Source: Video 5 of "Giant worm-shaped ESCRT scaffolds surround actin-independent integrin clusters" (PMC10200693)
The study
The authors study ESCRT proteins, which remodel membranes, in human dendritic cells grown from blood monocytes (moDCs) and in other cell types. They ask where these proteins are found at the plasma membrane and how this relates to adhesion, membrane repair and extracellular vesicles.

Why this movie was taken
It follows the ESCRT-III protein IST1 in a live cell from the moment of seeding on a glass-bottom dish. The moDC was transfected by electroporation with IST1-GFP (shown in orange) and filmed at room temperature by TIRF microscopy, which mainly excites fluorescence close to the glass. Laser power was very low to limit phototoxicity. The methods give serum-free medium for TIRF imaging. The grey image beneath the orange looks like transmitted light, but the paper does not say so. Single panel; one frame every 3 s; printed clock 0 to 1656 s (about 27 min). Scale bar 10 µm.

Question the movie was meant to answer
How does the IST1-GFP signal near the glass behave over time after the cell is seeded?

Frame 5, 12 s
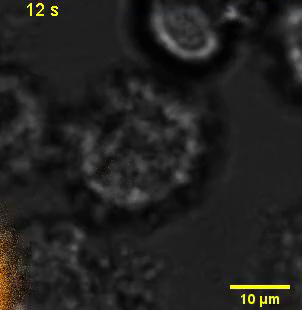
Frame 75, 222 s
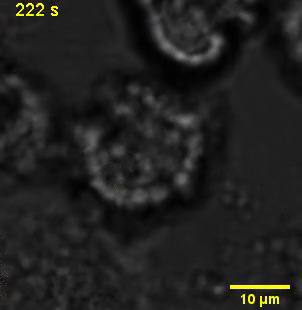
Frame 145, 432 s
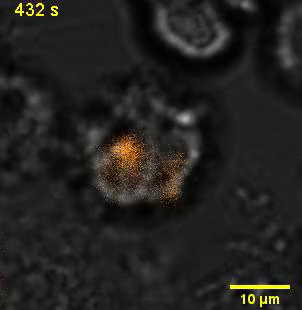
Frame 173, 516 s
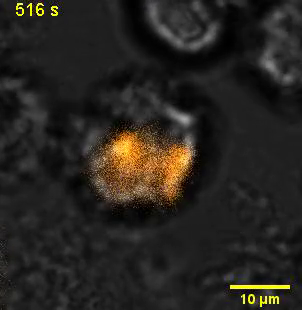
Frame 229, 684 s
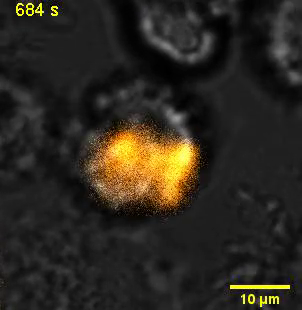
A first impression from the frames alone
The marginal IST1-GFP maximum moves along the cell edge, so this site was not fixed from birth. Seen: at 330-378 s the marginal signal is one compact patch at the corner away from the rounded neighbour. By 423-432 s that patch is weaker and the signal is drawn out along the edge. By 471-516 s the brightest point is near the opposite end of the strip, about 6 µm away by eye, and it stays there. The first patch does not move meanwhile. My notes treated the strip as one growing site, but the original focus fades as a new maximum appears further along. Inference: the cell may zip its edge onto the glass, a band of actin-driven contact may travel along the margin (roughly 0.1 µm/s if continuous), or one IST1 site may disassemble while another forms. Known: travelling actin waves occur at the ventral membrane of several adhering cell types.

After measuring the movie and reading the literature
Brightest edge spot switches ends without visible travel
In one immune cell settling on glass, one of its two early glowing spots lost about half its light while a second bright spot appeared about 5.5 µm away along the same edge, with no strong spot seen moving between them; uneven contact with the glass is the likeliest but untested cause.

First, what could not be tested: whether IST1 itself redistributes. That needs a membrane or cytosolic reference, reflection images and more cells. This is one event, in one cell, in one movie; of two early patches, one fades.

Seen. As a dendritic cell settles on glass, a compact corner patch of IST1-GFP appears at 312-327 s, peaks at 384 s and loses about 48% by 468 s, while the first patch brightens by about 40%. Drift is small, luma agrees and saturation is negligible at the corner. The brightest point along the strip changes from the corner to about 5.5 µm away between 444 and 462 s.

It is a hand-over, not a demonstrated journey. Some 3.8 µm of edge crosses the same level within 9 s. A synthetic moving patch about as bright as the corner's loss was detected by the same measurement, and the real data show no such sequence; a weaker band could escape. The quoted 0.1 µm/s has no support.

The corner's intensity recovers, passing its first peak by 516 s, and later dips and recovers with mid-cell. That looks more like membrane moving nearer to and further from glass than like dismantling. But several measurements cut against a simple tilt or whole-footprint change. The first patch keeps its pattern (0.93-0.97) while the strip does not (0.07-0.55). The corner does not regain clear prominence. The left margin and first-patch rim do not share the later fluctuations, and corner-to-middle coupling during the fade is weak in one test and moderate in another. The effect is regional.

Videos 6 and 7 start with formed structures and show stable patterns, so the early phase cannot be repeated there.

The paper describes Video 5 as immobile structures forming within about 5 min. Its fixed cells show little more than one punctum at 10 min and about one 0.7 µm2 structure per cell at 15 min. The corner patch, about 4.5 µm2 at 5-6 min, may therefore include contact footprint. This is inference across different methods: overexpressed GFP at low resolution against endogenous protein in fixed cells. It does not contradict later immobility.

The nearest opened paper shows landing T cells making transient TIRF contact spots that fluctuate vertically with little sideways motion. What is left as new is a larger example with IST1-GFP in one dendritic cell. I put uneven settling at about 60% and IST1 dismantling and reforming at about 18%.

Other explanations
1. One IST1 assembly dismantles while another forms: about 18% (raised). For: P1 is stable while the corner fades; prominence does not recover; fade-window coupling is only weak to moderate. Against: endogenous structures are tiny at 10 min; corner intensity returns and co-fluctuates with mid-cell; formed structures in V7 hold their pattern (r 0.98-0.997), although their individual relative intensities vary 0.41-1.87-fold over 24 min.

2. Ordered zippering from corner to upper end: about 9%. For: loose low-threshold order 372->459 s. Against: S=40 is crossed together; zippering does not predict fading of the start.

3. Travelling actin-driven contact band: about 7%. For: adhesive actin waves bring membrane closer to glass in other cells. Against: an injected mover of matching amplitude would have been seen. A weak band is not excluded; there is no actin channel.

4. Focus, lamp, drift, compression, saturation or a nudge: about 6%. Against: P1 rises as the corner falls, debris gradient energy is flat at 7.6-8.1, luma agrees. For: the rounded neighbour moves and loses about 15% gradient energy then, so a nudge is possible.

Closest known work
PMC4361759 (opened, passages) is nearest: T lymphocytes landing on surfaces show TIRF contact spots lasting under 1 s to a minute or more, with minimal lateral displacement and transverse fluctuations, before spreading. Same: spots that come and go in place on landing. Different: T cells, 0.4 µm spots, no ESCRT reporter. Left as new: a micrometre-sized version with IST1-GFP in one dendritic cell.

PMC3206032 (opened, passages): propagating actin/integrin waves with closer membrane by reflection microscopy. Different: measured propagation, away from the cell edge, in spread cells.

PMC10200693 (source, opened): formation and immobility; not the hand-over.

PMC2581916 (search result only): early spreading by initial contacts.
PMC7473513 (search result only): ESCRT recruitment and disassembly at virus budding sites.

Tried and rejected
R-B alone misreads the saturated upper end as dim; replaced by S. Whole-field focus or lamp change rejected for 384-468 s because P1 rises. Lateral sliding rejected: centroid within 1 px from frame 105 to 137. Adjacent exact repeats: none. First V6 peak picking landed in the bright neighbouring cell; redone on the rings, four of which dim slowly (196->147, 188->147, 90->62, 82->47) and one holds (87->86). My earlier statement that the whole pattern was unsettled before 8 min is withdrawn: P1 was stable. My earlier use of corner recovery as proof that the same focus returns is narrowed. Counting intermediate local peaks proved useless as a travel test: 14 of 25 real frames have one, and the injected movers give 8-13. Search for a cytosolic TIRF reference method found nothing useful.

